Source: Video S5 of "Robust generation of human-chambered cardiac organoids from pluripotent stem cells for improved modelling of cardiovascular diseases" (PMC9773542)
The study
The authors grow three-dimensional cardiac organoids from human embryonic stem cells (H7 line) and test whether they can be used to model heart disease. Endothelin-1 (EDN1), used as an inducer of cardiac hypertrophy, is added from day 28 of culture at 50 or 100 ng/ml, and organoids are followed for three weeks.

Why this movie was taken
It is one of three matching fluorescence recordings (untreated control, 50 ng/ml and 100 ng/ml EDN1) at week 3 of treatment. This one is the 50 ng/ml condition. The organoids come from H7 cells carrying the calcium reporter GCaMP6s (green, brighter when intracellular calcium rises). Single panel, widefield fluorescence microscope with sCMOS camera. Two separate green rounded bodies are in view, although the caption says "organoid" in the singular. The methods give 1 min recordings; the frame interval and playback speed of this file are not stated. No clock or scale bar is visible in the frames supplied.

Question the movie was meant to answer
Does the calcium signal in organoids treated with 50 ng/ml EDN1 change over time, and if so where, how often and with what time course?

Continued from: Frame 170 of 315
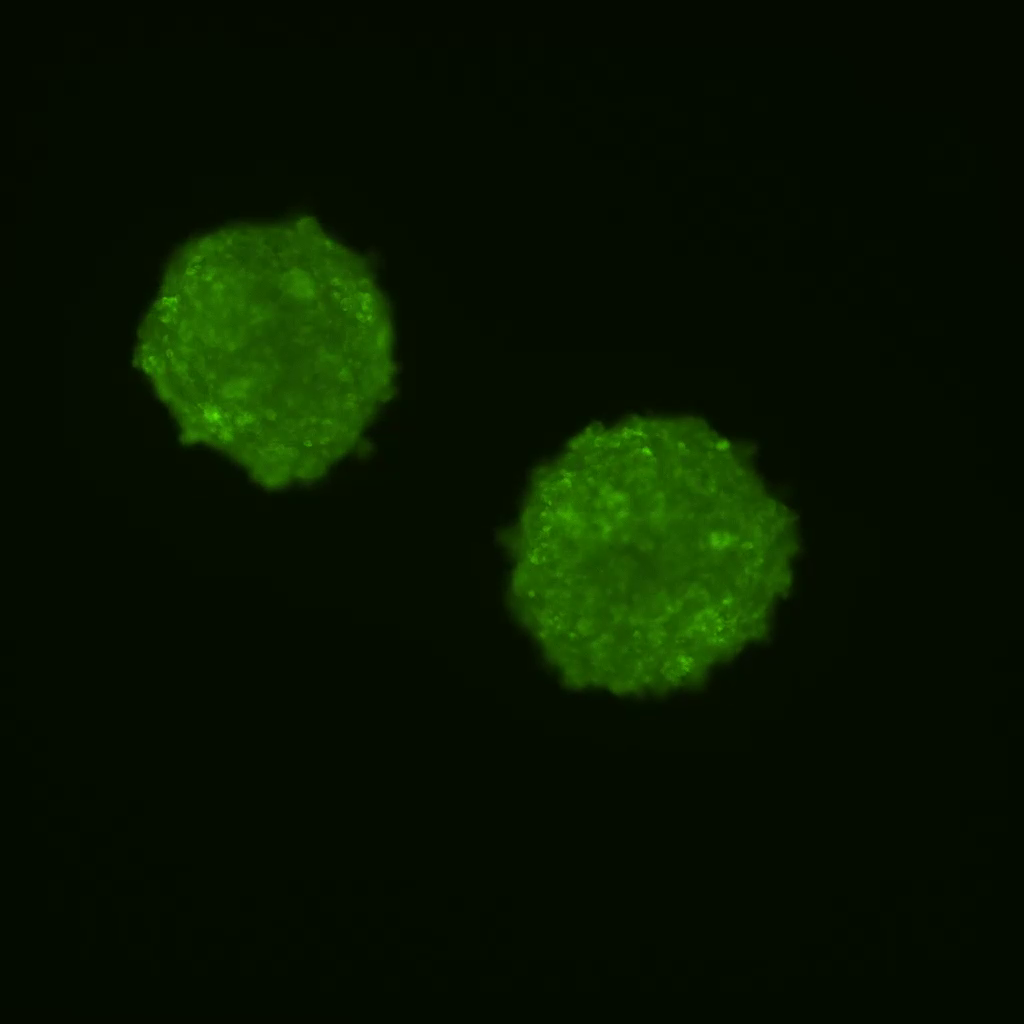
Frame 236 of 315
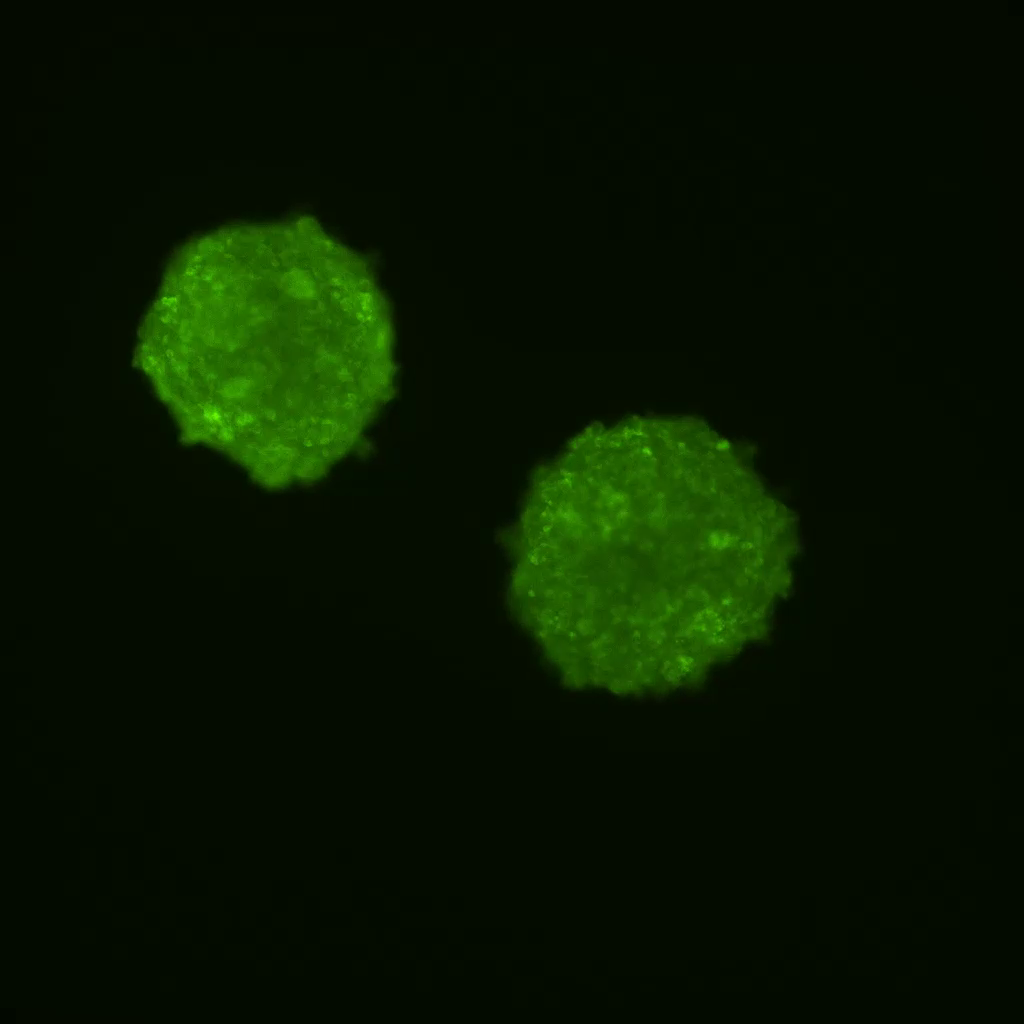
The two organoids have drifted well out of step, which is strong evidence that each follows its own pacemaker. The smaller trails by about 3 frames near frame 171 but by more than 6 near frame 220: GCaMP6s signal in the larger organoid rises between frames 218 and 220, while the smaller stays low to frame 224 and rises over 225 to 227, a third of a cycle later. The smaller organoid also keeps clearing calcium while the larger fires, so there is no sign of conducted excitation, though weak interaction remains possible.

From about frame 188 to 200 both organoids rise and fall too fast, at the same frames though at different phases of their cycles. That points to about five missing frames in the file, not premature beats. Allowing for them, the larger organoid runs at about 18 frames per beat and the smaller at about 19, so the larger gains roughly one frame each beat, and this difference in pacemaker rate opens the lag.

Outside that stretch each transient still rises over six to seven frames and recovers more slowly, across the whole tissue. Lows and peaks resemble earlier ones, so calcium handling appears stable even as relative timing shifts. None of this identifies an EDN1 effect.

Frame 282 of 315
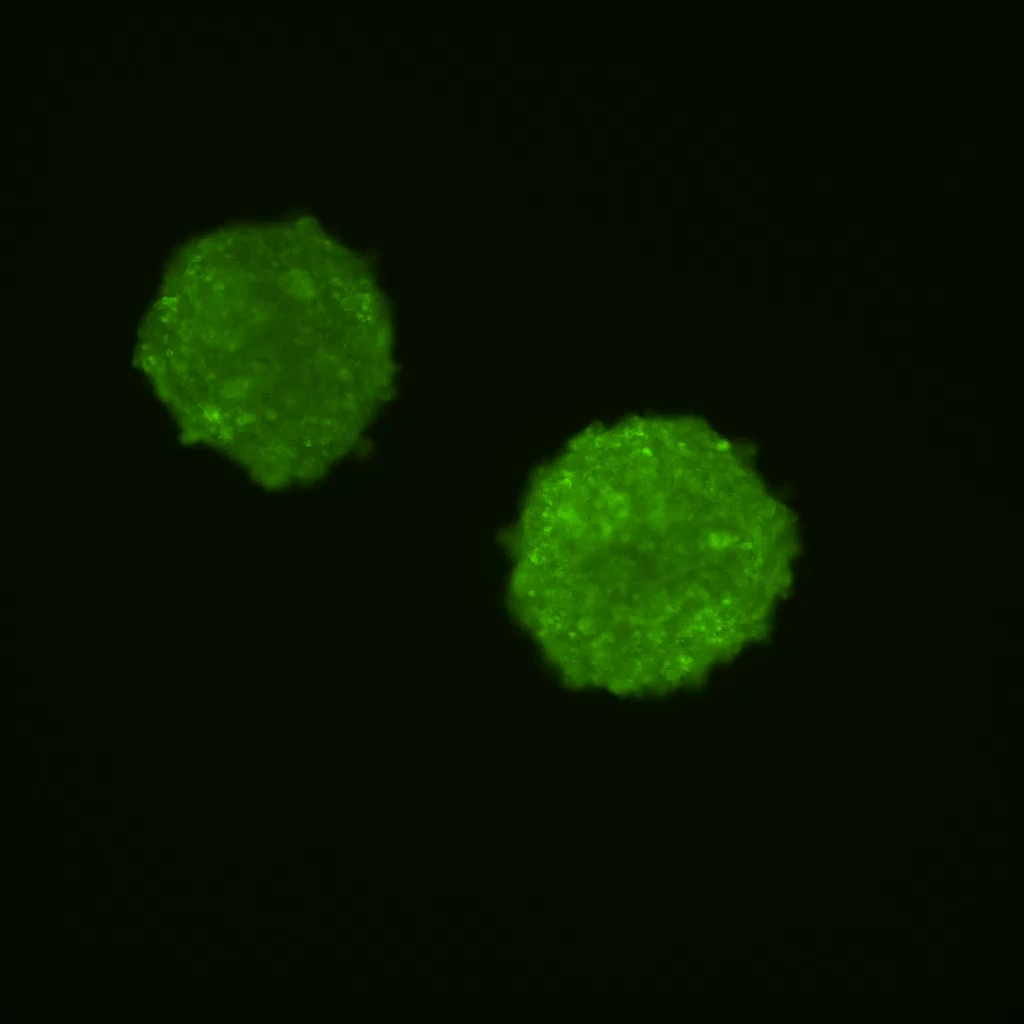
The two organoids now fire almost alternately, because the larger one has been beating faster than its neighbour. Its pacemaker fires near frames 237, 254.5 and 273, at intervals of about 17.5, 17 and then 18.5 frames, while the smaller fires near 245 and 264 and holds 19. The lag therefore grows by up to two frames per beat, from about 6.5 to almost 10, half a cycle.

In the latest beats GCaMP6s signal in the smaller organoid is rising at frame 264, while the larger is clearing calcium, and peaks near 269. The larger rises from about frame 272, peaks near 278 and is about a third recovered by 282, when its neighbour is low and has not visibly fired again. Neither transient visibly triggers or interrupts the other, further weakening the case for coupling. The faster phase probably reflects slightly quicker pacemaker depolarization in the larger organoid, and the last interval suggests that it is already easing.

Each tissue still brightens as a whole, with no separately firing patch, and returns to similar low levels. Calcium release and clearance therefore remain balanced, but an EDN1 effect still cannot be judged without the control.

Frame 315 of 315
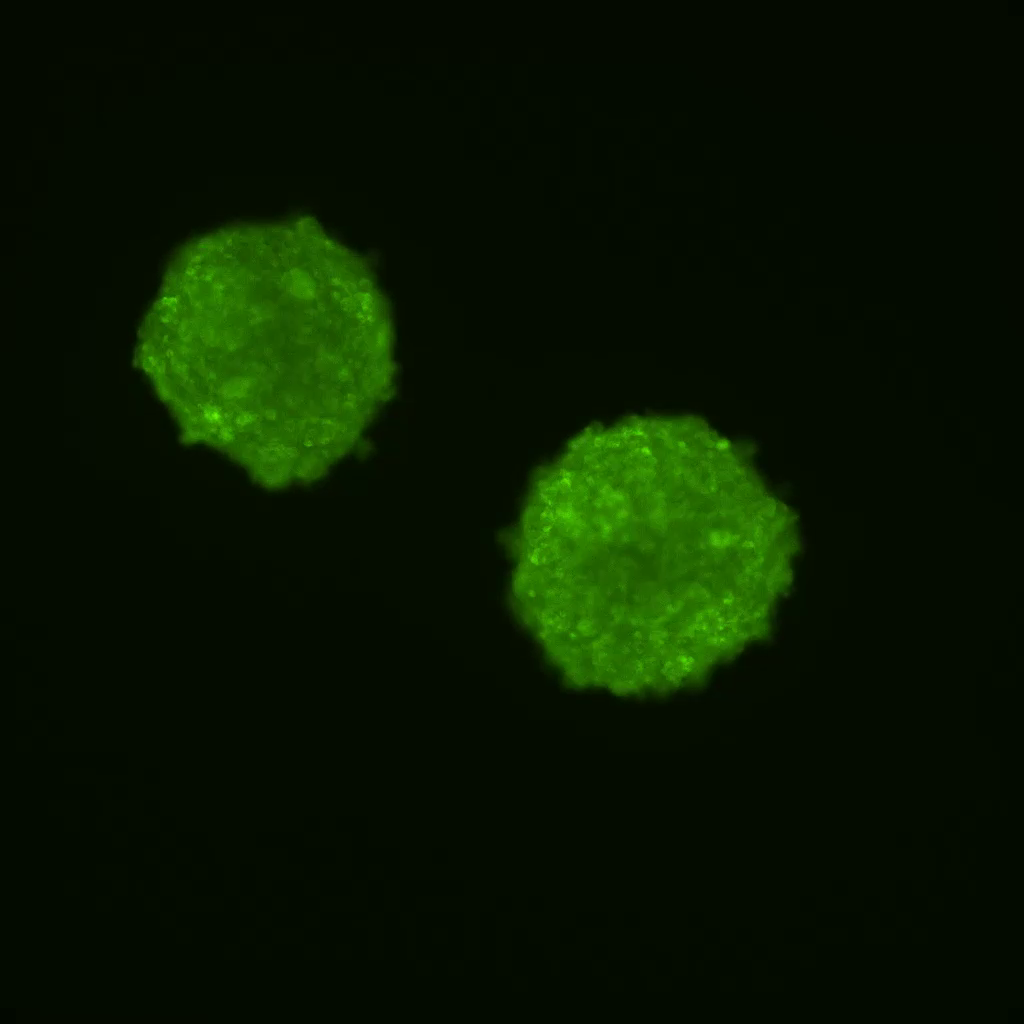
The two organoids still fire almost alternately, but the lag has stopped growing because the larger one has slowed. The larger organoid fires near frames 293 and 313.5, now at about 20 frames per beat, while the smaller fires near 284 and 303 at about 19.5. The lag accordingly peaks at about 10.5 frames and slips back to about 10. In the last cycle the smaller organoid begins to rise at 302, peaks near 308 and is clearing calcium by 313, while the larger falls to its low at 311 and then fires again.

The larger organoid's pacemaker has therefore gone from faster than its neighbour to slightly slower. This could be spontaneous variation or weak interaction, but two beats cannot show phase locking. As its interval lengthens, its GCaMP6s signal falls to its lowest levels of the recording, as expected when clearance has more time before the next release.

Over the recording, GCaMP6s reports recurring, tissue-wide calcium transients in both organoids, with slower recoveries than rises, no arrhythmic patch and no lasting calcium build-up; peaks decline by only a few percent, perhaps from bleaching. Whether 50 ng/ml EDN1 altered this rhythm requires the untreated control.

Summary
Both organoids behave as spontaneously beating heart tissue. In cardiomyocytes generally, an action potential admits calcium and triggers sarcoplasmic release; SERCA and the sodium-calcium exchanger then clear it. GCaMP6s reports the resulting cycle and exaggerates its slow tail.

The smaller organoid fires 17 times, every 18.4 to 19.6 frames outside the gap described below; the larger fires 18 times and is less even, at 17 to 20 frames. Each rise takes six to seven frames and recovery about twelve, with no flat rest before the next beat. Within each organoid's interior, most activation falls within about half a frame, as expected for well-coupled cells. The larger organoid leads by one to three frames for the first nine beats, by about six at frame 220, and by half a cycle at the end.

Lows and peaks show no lasting rise; peaks fall by a few percent, perhaps from bleaching.

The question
Yes, the calcium signal changes repeatedly. It rises by roughly half over its low level throughout each organoid, and bright clusters follow the same cycle. No interior patch fires alone.

Transients recur about every 19 frames, roughly 17 per minute if the recording spans one minute, but the frame interval is unstated. Slow GCaMP6s kinetics limit true time course.

The matched recordings do not show a clear effect of 50 ng/ml EDN1 on rate. Assuming equal frame intervals, three untreated organoids average about 24.5, 16 and 13 frames per beat, the last irregularly, so the treated pair falls inside their spread. At 100 ng/ml one organoid beats every 18 frames and the other shows only a small, fast ripple. Two or three organoids per dose cannot establish a dose effect.

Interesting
1. From frames 188 to 200 both organoids run through their cycles too fast, at different phases, as if about five frames were missing. The matched fluorescence files have 320 frames and this one 315, which supports missing frames over premature beats. Confidence is high; original timestamps would settle it.

2. The organoids slide from near synchrony to near alternation, mainly because the larger speeds up between about frames 171 and 255 and then slows. Separate pacemakers are very likely. Weak interaction is unknown; in other work, non-touching cardiac spheroids synchronized through a shared compressing surface (PMC8313529). Longer recordings, then separating the organoids, would test this. Gap-junction block would test only a hidden cellular bridge.

3. Calcium rises strongly, yet the tissue moves by well under 1% of its diameter each beat. Untreated organoids move about as little, so this is not evidence of EDN1-weakened contraction. Immature myofilaments, stiff tissue or movement out of the focal plane could explain it. Force measurement alongside calcium, plus sarcomere staining, would distinguish these.

4. Main rises are slightly slower in this pair (10 to 90% in about 4 frames) than in the three untreated organoids (3.0 to 3.4). EDN1 might slow release or its spread, but display scaling, frame rate and organoid variation could produce the same difference. Confidence is low; calibrated, faster imaging of many organoids would test it.

